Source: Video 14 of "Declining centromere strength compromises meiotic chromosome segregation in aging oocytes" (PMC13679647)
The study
The authors examine how centromere proteins and spindle organisation relate to chromosome behaviour in oocytes from young and older female mice, using live imaging and TRIM-Away, in which an injected antibody plus TRIM21 degrades a target protein.

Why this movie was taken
CENP-A and CENP-B are two centromere proteins that can each help hold CENP-C, a kinetochore component. This oocyte is from a CENP-B knockout mouse. While arrested in prophase I it was injected with TRIM21 mRNA and a CENP-A antibody, plus mRNA for mNeonGreen-CENP-C, then released to resume meiosis. Companion movies show control antibody and mNeonGreen alone. Single panel: chromosomes (magenta, H2B-mScarlet); the mNeonGreen-CENP-C channel is not shown. Confocal imaging every 6 min; the clock runs from 0.0 to 13.9 h, and the caption says filming starts at germinal vesicle breakdown (GVBD). Scale bar 10 µm.

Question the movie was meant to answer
With CENP-A degraded and CENP-B absent, how do chromosomes behave during the meiotic division when extra CENP-C is supplied?

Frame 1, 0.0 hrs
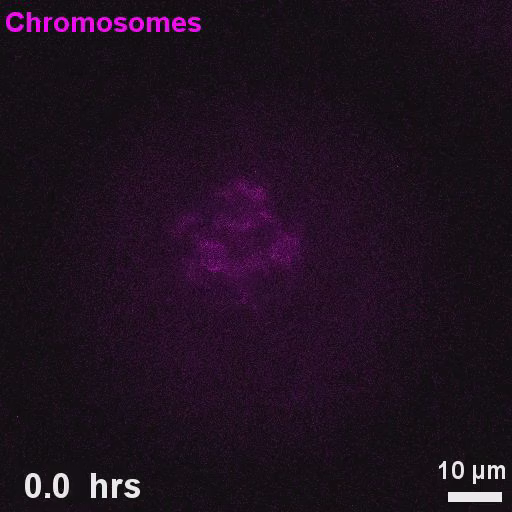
This mouse oocyte is a single large cell resuming meiosis I with 20 bivalents, each a pair of homologous chromosomes held together by crossovers and cohesin. Normally, after the nuclear envelope breaks down, microtubules build a spindle without centrioles. Kinetochores attach the two homologs to opposite poles over several hours, the spindle moves to the cortex, and separase then releases the homologs, one set going into a small polar body. CENP-C underlies this by linking centromeric chromatin to the outer kinetochore proteins that grip microtubules. CENP-A nucleosomes hold CENP-C, and CENP-B, bound to satellite DNA, offers a second hold. Here CENP-B is absent and CENP-A is targeted for degradation, so the test is whether surplus CENP-C can still support alignment and segregation.

At GVBD the chromosomes are not yet organised by a spindle: H2B marks diffuse clumps and strands, spread over roughly 20–25 µm around darker gaps, much like the layout of the former nucleus. Condensation looks incomplete, although weak signal blurs individual bivalents. Faint H2B haze fills the cytoplasm, probably unincorporated protein, and fits an opened nucleus, though the envelope itself is unlabelled. CENP-A loss and CENP-C loading cannot be judged from this channel.

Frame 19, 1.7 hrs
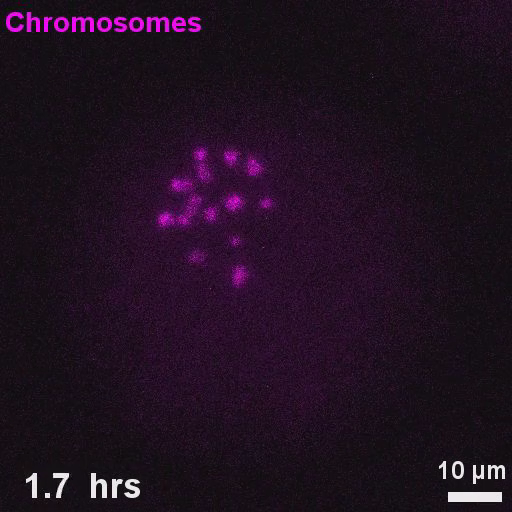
The bivalents condense quickly, then move over long distances without settling at a spindle equator. By 0.5 h, H2B resolves into compact bodies, probably through condensin-driven compaction, although continued H2B translation may add to the brightness. The bodies string out along one axis, spanning about 45 µm at 0.8 h and about 50 µm at 0.9 h, with a distinct group at one end. Two groups with a few bodies between them persist at 1.1 h. The far group then travels back: at 1.3 h most of it lies about midway as a short row, and by 1.4 h it has joined the other group, leaving one straggler. Total H2B signal hardly changes, so few if any chromosomes left the imaged depth. By 1.7 h about 14 bodies are scattered over roughly 26 by 22 µm.

This is unlikely to be anaphase, which normally comes hours later, and the separation does not last. A young microtubule array that elongates with chromosomes at both ends and then collapses, or tilts into depth, would explain such a joint return; the array is unlabelled here. Control oocytes from the same study also stretch out early, but only to about 30 µm, so weak CENP-C anchoring may exaggerate a normal phase.

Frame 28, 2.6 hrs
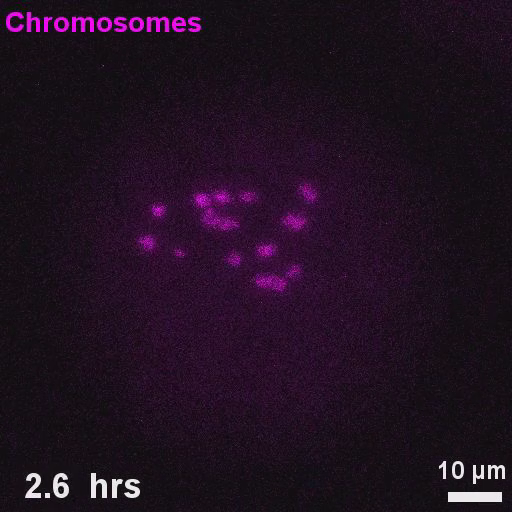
The bivalents are still in prometaphase: they move as a loosely connected population and spread further, with no equatorial plate. At 1.9 h they occupy a long field about 27 µm by 15 µm. Its long axis then swings by roughly a right angle by 2.3 h, and the field widens to about 33 µm by 2.6 h while shifting several micrometres toward the oocyte interior. This coordinated movement probably reflects an acentriolar microtubule array turning and expanding with the chromosomes it carries, though the spindle is unlabelled.

Several bodies lengthen along the new axis, and a beaded row about 10 µm long appears at 2.3 h, then partly separates. Bivalents could be stretched between opposing pulls, or neighbours may simply overlap. In normal mouse oocytes, chromosomes usually gather into a belt around the young spindle at about this stage. The emptier middle could be a belt seen obliquely, but its breadth makes poor congression at least as plausible. Weak kinetochore attachment would fit, but it is not yet demonstrated.

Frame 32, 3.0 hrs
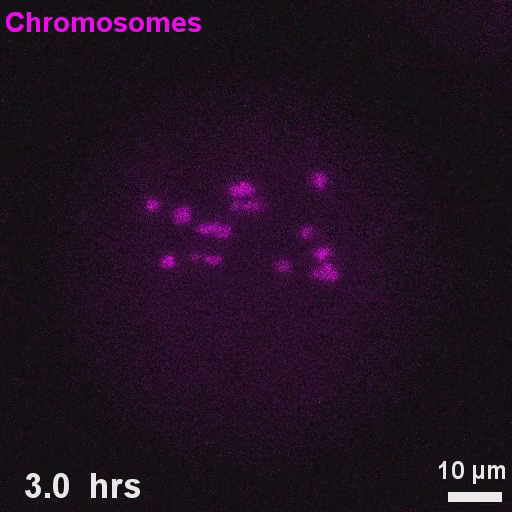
The bivalents remain in unresolved prometaphase, and the loose population is now parting into two uneven groups instead of gathering at an equator. Its long axis has held since 2.6 h while its length has grown slightly, to about 36 µm. Most of the change comes from a few bodies: a small cluster moves roughly 10 µm toward one end, joining other bodies there, while those at the opposite end shift little. That opens a gap of around 10 µm.

As the cluster moves, it leaves a fainter body behind between 2.8 and 2.9 h, which then follows it. Its elongated shape was therefore probably overlapping chromosomes, although early homolog separation cannot be excluded.

The growing gap makes an obliquely viewed belt less likely. Motors or an elongating microtubule array probably carry chromosomes outward without enough kinetochore engagement to bring them back, as weak CENP-C anchoring could produce. Anaphase would be very early, and no two balanced sets are visible.

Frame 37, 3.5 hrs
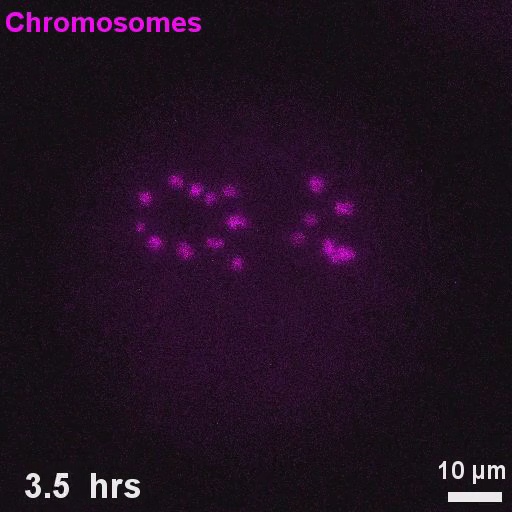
The bivalents are still in mobile prometaphase, and they trade between the two groups rather than separating for good. One body crosses from the larger group to the smaller, covering about 13 µm in roughly 20 minutes. Another drifts about 8 µm the opposite way, so the gap partly fills near 3.2 h and then reopens. The earlier parting was therefore not a lasting split, and two-way traffic argues further against anaphase. Brief motor-driven transport along microtubules without stable attachment to both poles could produce this, and weak CENP-C anchoring remains a possible cause.

The larger group loosens into an open ring about 18 by 15 µm across by 3.5 h. Chromosomes may lie around a microtubule mass, perhaps pushed outward along their arms, but a chance arrangement is possible. As overlaps resolve, about 17 compact bodies become countable; with no excess over 20, most are probably still intact bivalents. The whole population now spans about 40 µm, still without a metaphase plate.

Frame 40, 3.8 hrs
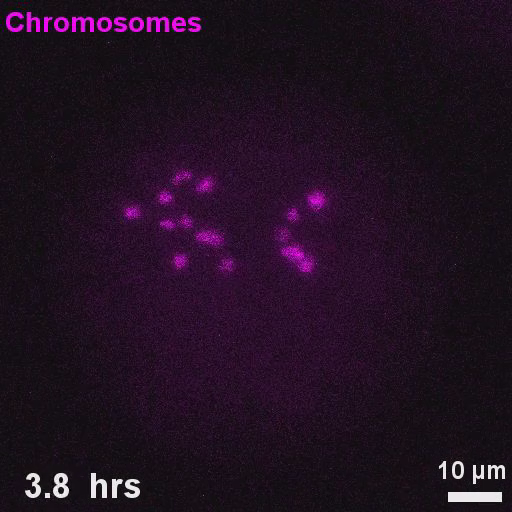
The bivalents remain in prometaphase, but over these roughly 18 minutes they rearrange within their two groups, with no clear crossing between them. The larger group's open ring breaks up: by 3.7 h several bodies occupy its middle, and by 3.8 h a short row runs through it. The ring was therefore temporary, which weakens the idea of a stable microtubule mass holding chromosomes around it.

The smaller group moves inward, its main cluster by about 7 µm, and narrows into a curved row about 12 µm long that bulges toward the other group. Its bodies may sit at similar distances from a shared microtubule focus, although overlap in projection could also produce the curve. The whole population shortens slightly, to about 36 µm, while the gap of around 10 µm stays open. Inward movement argues against anaphase, yet neither group is joining a common equator. Chromosomes evidently still move, but probably lack lasting attachment to two opposed poles.

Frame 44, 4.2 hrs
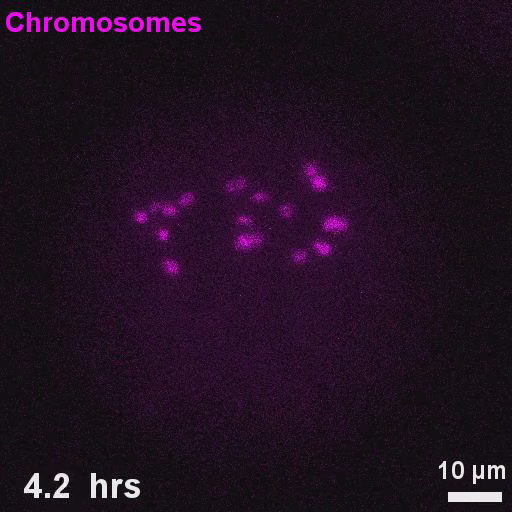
The bivalents are still in prometaphase, and members of the larger group now stream toward the smaller one, so the gap that seemed to divide them was not lasting. By 3.9 h the larger group draws out into two loose rows, the clearer about 18 µm long, and bodies fill the gap. One body leaving its lower edge seems to cover about 7 µm in the first 6 minutes, then slows as it nears the smaller group. Such bursts suggest transport along microtubules, and the rows may briefly mark bundles, though those are unlabelled.

By 4.2 h a new gap of roughly 8–12 µm has opened behind the streaming bodies. About six chromosomes remain at the original end, with a middle cluster and the other group ahead. The middle cluster could be starting congression, but the population still spans about 39 by 20 µm with no plate. About 18 countable bodies still fit mostly intact bivalents. Weak kinetochore anchoring remains plausible, since homologs held from both poles should settle near the equator.

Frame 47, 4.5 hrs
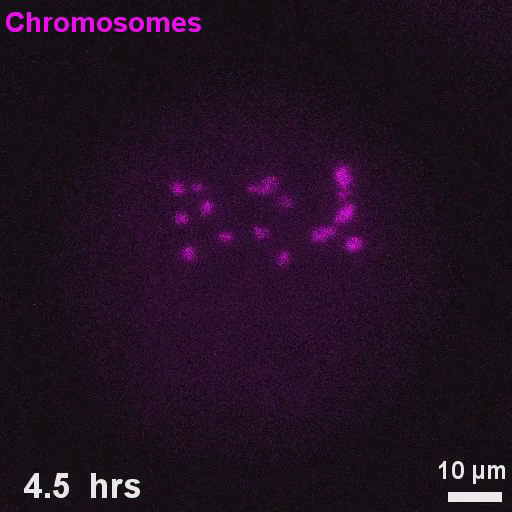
The bivalents remain in prometaphase, and their two-way traffic continues: the middle cluster hinted at earlier breaks up instead of becoming a plate. Its brightest elongated body, probably two overlapping chromosomes, travels about 14 µm to the far group in 18 minutes, fastest in the first 6 and slower as it arrives. Two neighbours drift the opposite way by 3–5 µm, although some identities are uncertain among the crossings. Opposing movements by nearby chromosomes point to individual transport along microtubules, not just spindle rotation or cell drift.

The original group also moves steadily inward, its outer edge by about 7 µm, so the population shortens from about 40 to 36 µm and the gap beside it largely fills. At the other end, about five bodies form a column roughly 15 µm long across the long axis. It resembles part of a plate, but lies at the population's edge while the rest stay scattered. These bodies probably share a microtubule region without stable attachment to both poles; weak CENP-C anchoring remains one possible cause.

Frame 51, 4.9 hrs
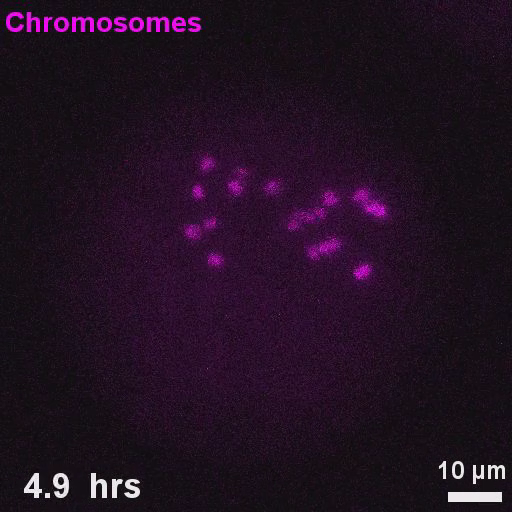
The bivalents remain in prometaphase, and the plate-like column at one end proves short-lived. By 4.6 h it straightens into a row about 15 µm long, while the other chromosomes form two looser columns beside it. By 4.8 h its upper members have bunched and its lower ones have separated. A stable equator should retain chromosomes, so this probably reflects passing microtubule organisation without secure attachment to opposite poles.

The middle column then empties in both directions. One body appears to cover about 7 µm into the original group in 6 minutes, while another moves about 4 µm the other way and joins a pair. Several dimmer bodies line up over roughly 7 µm, pointing along the population's long axis; they may be queued on a microtubule bundle, although a stretched bivalent could contribute.

The population still spans about 38 µm, and roughly 17 countable bodies give no clear sign of homolog separation. Supplied CENP-C has not produced alignment by 4.9 h, though its centromeric loading remains unseen.

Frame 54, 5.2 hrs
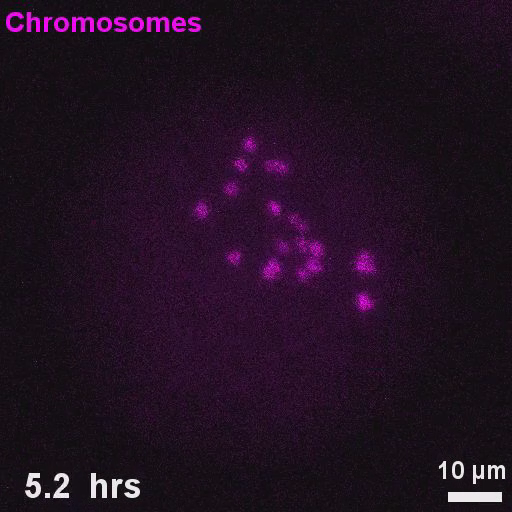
The bivalents are still in prometaphase, and two kinds of movement now combine: the population turns as a unit while individual chromosomes also move into its middle. The two ends swing the same way round, turning the long axis by roughly 30°, while its length stays near 38 µm. That coordination suggests a shared microtubule array rotating with its cargo, although rolling of the whole oocyte could contribute.

On top of this, one body leaves the far group and covers about 15 µm to reach the middle, while another leaves the original group and moves about 8 µm to meet it. By 5.2 h about eight bodies sit within roughly 9 by 12 µm, leaving two bright bodies behind at the far end. This inward traffic from both sides resembles congression, and some CENP-C-dependent kinetochore grip could contribute. However, the 4.2 h cluster dispersed, so only retention would show stable attachment to both poles. The roughly 17 countable bodies still show no clear homolog separation.

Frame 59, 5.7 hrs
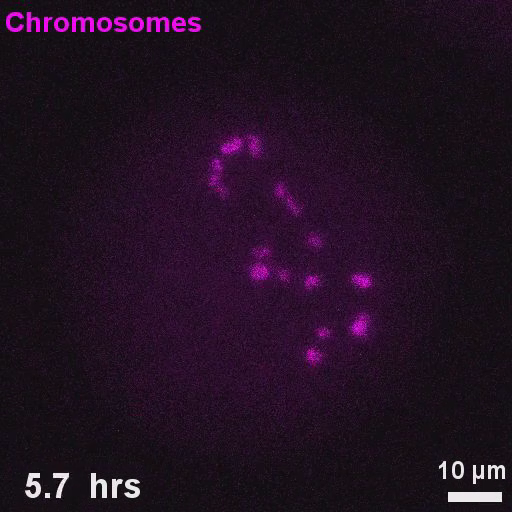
The bivalents fail the retention test: the middle gathering seen at 5.2 h breaks up again, so the inward traffic was not lasting congression. A closely spaced pair leaves it and travels about 16 µm, fastest between 5.3 and 5.5 h at roughly 5 µm per 6 minutes, then slows and separates into two visible bodies. Meanwhile, the larger of the two far chromosomes slides past the smaller, so even close neighbours move independently. Microtubule-based transport without stable attachment to both poles remains the likeliest explanation.

At the opposite end, several bodies draw into a curved row about 14 µm long, open toward the middle. They may gather around a shared microtubule focus, although a transient projection is possible, as with earlier arcs.

The population stretches to about 42 µm. Separation of the traveling pair could suggest early homolog loss, but two neighbouring bivalents parting is equally plausible, and about 16 countable bodies give no evidence of excess. Weak CENP-C anchoring still fits, though kinetochores are unseen.

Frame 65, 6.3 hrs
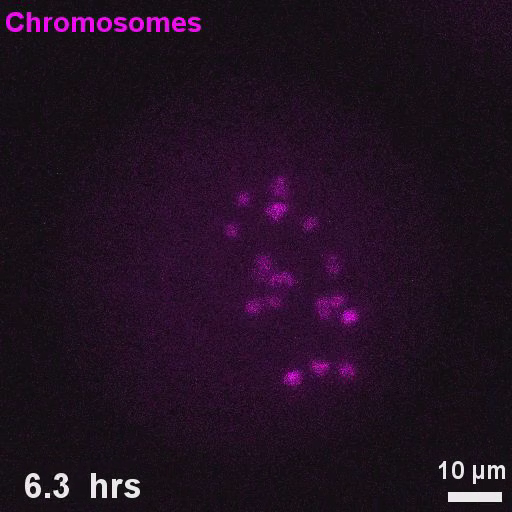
The bivalents remain in prometaphase: the population first stretches further, then draws inward and regroups without forming a plate. The curved row breaks up by 5.8–5.9 h, so it was transient. The span grows from about 42 to about 46 µm by 5.9 h, then falls to about 37 µm by 6.3 h as that end moves back in by roughly 8 µm. An unlabelled microtubule array lengthening and shortening with its cargo could do this.

At the opposite end, traffic runs both ways: a body from the middle joins the far group, which bunches by 6.0 h and then splits. Three bodies turn back inward and three stay out in a row about 10 µm long. About nine bodies now occupy a broad central zone, but earlier gatherings dispersed, so this is not yet congression. Control oocytes from the same study have a compact plate by 5.9 h, making a persistent lack of stable attachment to both poles more likely here than mere early mobility.

A thin, roughly 6 µm body near the middle persists until 5.9 h, then resolves into separate parts. It may be a stretched bivalent losing its link or two neighbours parting; about 17 countable bodies cannot decide.

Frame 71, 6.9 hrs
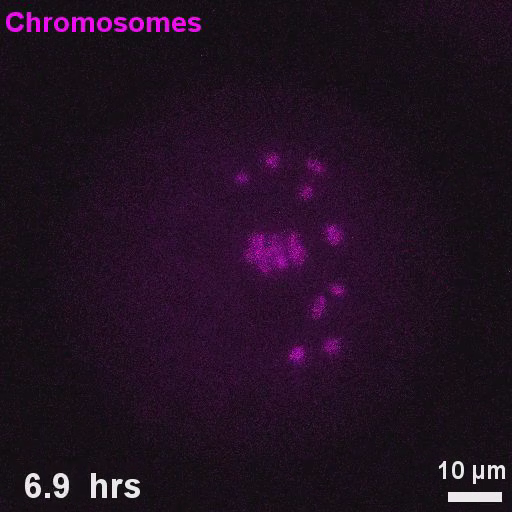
About half the bivalents now gather in the first compact, plate-like group, while the rest stay outside it. At 6.5 h they are still scattered. From about 6.6 h central bodies converge, and by 6.8 h a tight mass has formed with a trail of bodies leading into it. One joins from roughly 10–12 µm away in about 12 minutes, which suggests active transport along microtubules.

By 6.9 h the mass is about 11 by 7 µm and lies near midway along the population. Its parts are elongated side by side along the long axis, as expected for bivalents pulled toward opposite poles. Some kinetochores may therefore be making useful attachments, so my earlier inference of persistent failure now looks too broad. Supplied CENP-C need not be the reason: a companion CENP-A-targeted, CENP-B-knockout oocyte given mNeonGreen alone also gathers a core late in prometaphase, with several chromosomes left outside.

About nine bodies remain outside, mostly toward the two ends, and the population still spans about 36 µm. Alignment is thus partial. Clumping without stable attachment is also possible, and retention will be the test. No paired chromosome masses separate, so anaphase is not evident.

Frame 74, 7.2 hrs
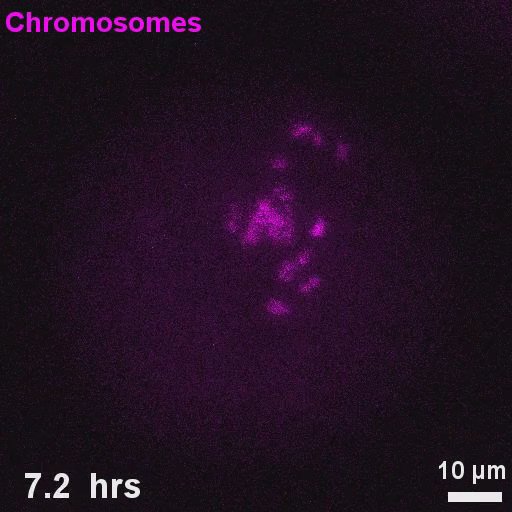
The plate-like group passes the retention test only in part: a core of bivalents stays together, but its edge loosens. The mass remains compact at 7.0 h, then extends an arm roughly 5 µm long toward one end at 7.1 h. By 7.2 h it has opened into an inverted V, and two fainter bodies lie at its margin. Some kinetochores may hold attachments while others slip or lose them, although tilting of the plate could also reveal bodies previously hidden behind others.

The whole population also shifts, the core by about 5–6 µm, while its long axis turns roughly 15°. This probably reflects movement of a shared spindle, though whole-oocyte drift could contribute. Chromosomes at the trailing end move farther, closing on the core by about 4–6 µm, whereas those at the leading end keep their distance. Inward movement could be late congression, but with about 11 bodies outside or at its margin, alignment remains incomplete. No two sets part, so anaphase is still not evident.

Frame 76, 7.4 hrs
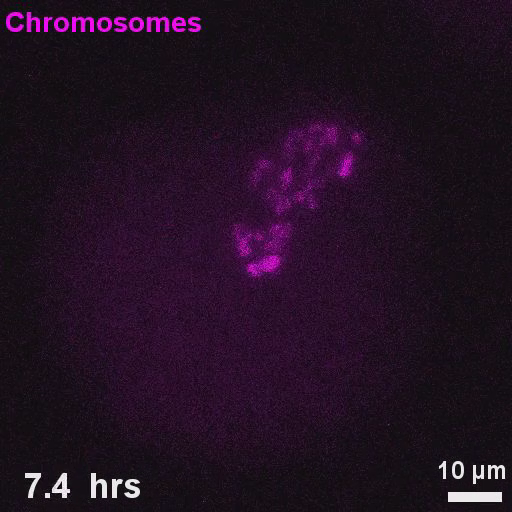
The oocyte has probably entered anaphase I without all its bivalents aligned. By 7.3 h the core shrinks as many smaller, dimmer bodies appear around it, and by 7.4 h it is gone. H2B now marks two groups: a loose one about 20 by 13 µm toward the nearby cortex and a compact one about 10 µm across, with a gap of only 2–3 µm between them. They differ in shape more than in content, since each carries roughly half the H2B signal. Some bodies look thin or V-shaped, as single homologs can be in anaphase I once separase cleaves arm cohesin. Countable bodies rise from about 17 to more than 20, although overlap prevents firm proof of separation.

One bright body outside the core lengthens to about 5 µm and moves some 12 µm toward the cortical end; it may be an unseparated, stretched bivalent. The opposite end moves inward by about 8 µm, so overall length barely changes, unlike an orderly anaphase in which two sets move apart. The outline of the cytoplasmic H2B haze starts to bulge beside the loose group, probably the cortex responding to nearby chromosomes. Supplied CENP-C may have supported partial attachment, but chromosome number in each group cannot be read from signal alone.

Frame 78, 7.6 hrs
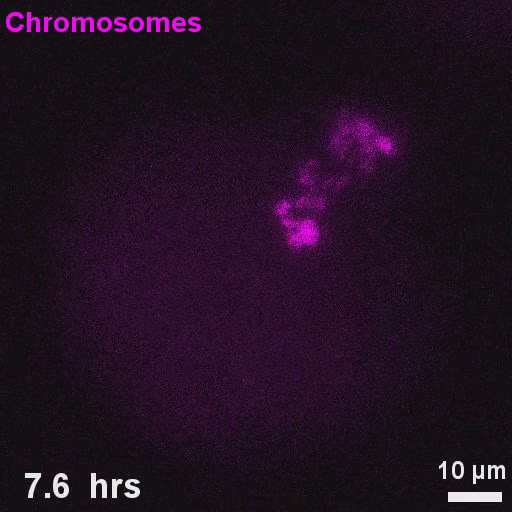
The oocyte appears to be continuing an untidy anaphase I and starting to push out a polar body, with chromosomes gathering at two ends while several remain between them. By 7.6 h, H2B marks a diffuse arch about 10 µm wide at the cortex and a denser inner mass about 6 µm across, with faint bodies strung between. The oocyte's H2B haze now bulges about 6 µm or more outward around the cortical arch, with shoulders drawn in on either side, as expected when a cortical actin cap and contractile ring shape a polar body; neither is labelled, so closure of a furrow cannot be judged. Together, polarised chromosomes and protrusion strengthen the anaphase reading, although single homologs still cannot be counted.

At 7.5 h the bright body flagged earlier trails a thin strand of roughly 8–9 µm. This is probably a stretched bivalent or lagging chromosome arm, though a row of overlapping bodies is possible; the strand is no longer distinct at 7.6 h.

The inner mass moves about 9 µm toward the cortex, only partly explained by whole-cell drift, so the population shortens from about 34 to 30 µm, without clear anaphase elongation. The shared array is probably moving cortically, perhaps through actomyosin forces. Lagging chromosomes fit weak or misdirected kinetochore attachment despite supplied CENP-C.

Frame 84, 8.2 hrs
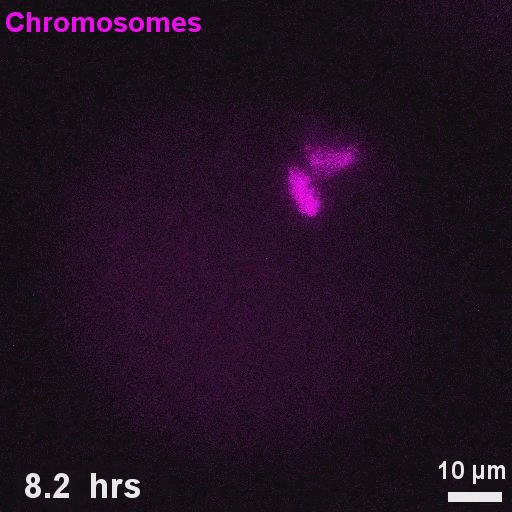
The oocyte's anaphase I chromosomes resolve into two compact sets with few laggards, but the sets and the polar body bulge around the outer one then draw back together. By 7.7 h the cortical chromosomes condense from an arch into a bar about 13 µm long, lying across the line between the sets. The intervening bodies, including a thin arm still projecting at 8.1 h, are drawn into the inner set, which becomes a rod roughly 10 by 4 µm by 8.2 h. This orderly collection suggests that many kinetochores or arms were carried poleward. The cortical set holds about 40% of the H2B signal, which may mean fewer chromosomes or only a dimmer, deeper position; neither set can be counted.

The set centres start about 19 µm apart at 7.6 h, come within 14–15 µm by 8.0 h and reach about 8 µm by 8.2 h. The bulge of the oocyte's outline, still clear at 8.0 h, subsides over the same minutes. Either the protrusion is retracting because its furrow fails, letting the sets come back together, or the young polar body is rolling over the oocyte so that the two sets stack along the viewing direction. Without a membrane label, lasting separation is the next test.

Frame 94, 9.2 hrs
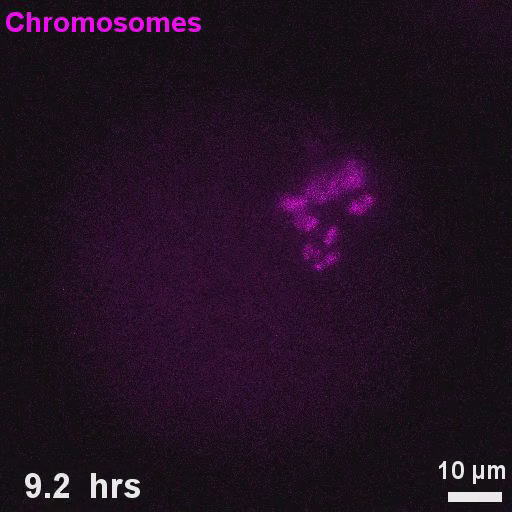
The oocyte's two chromosome sets meet in the image, and chromosomes then disperse as they would in a new prometaphase. The inner rod touches the cortical bar by 8.3 h, then bends into a hook joined to it by 8.5 h. The oocyte's outline is nearly round again by 8.4 h, with no distinct bulge around the bar. By 8.7 h separate bodies appear throughout and the sets can no longer be told apart. Two readings fit: cytokinesis failed and the protrusion was reabsorbed, mixing the sets, or the polar body has rolled over the oocyte and its set overlies the inner one. Summed H2B signal drops by roughly a third, as overlap in depth could produce, but that does not decide between them.

Around 8.9 h bodies surround an open area roughly 9 µm wide, and by 9.2 h an elongated mass about 12 µm long remains beside six or seven bodies, the whole spanning some 20 µm. Mouse oocytes normally go straight into meiosis II without decondensing, so microtubules are probably rebuilding a spindle and moving these chromosomes. They show no plate, and whether they are single homologs or residual bivalents cannot be resolved.

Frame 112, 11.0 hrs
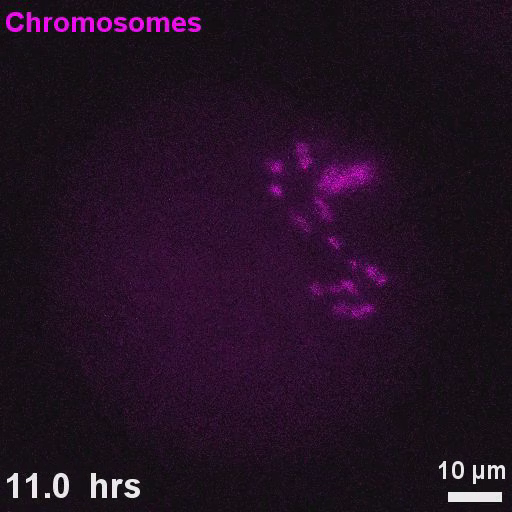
The oocyte's free chromosomes spread along a longer axis without aligning, while a compact mass near the cortex stays put. That mass holds together as a bar of about 11 by 5 µm from 9.5 h, and it carries roughly 40–45% of the H2B signal, close to the share of the cortical set before the sets met. It is therefore probably that same set, kept apart in a polar body lying over the oocyte's shoulder. Failed cytokinesis with mixing now looks less likely, though no boundary is visible and a shared-cytoplasm clump remains possible.

The free bodies travel inward by 9.8 h and form a chain by 10.1 h. Around 10.4 h, others emerge beside the bar on the opposite side, perhaps from behind it. By 11.0 h about 16 bodies span about 33 µm, with groups at both ends, a few between and the axis turned. This probably reflects growth and rotation of a meiosis II microtubule array carrying weakly attached chromosomes. Poor alignment recurs, consistent with inadequate CENP-C anchoring despite extra supply. Several bodies lie along the array axis, but whether any sister chromatids have separated is unresolved.

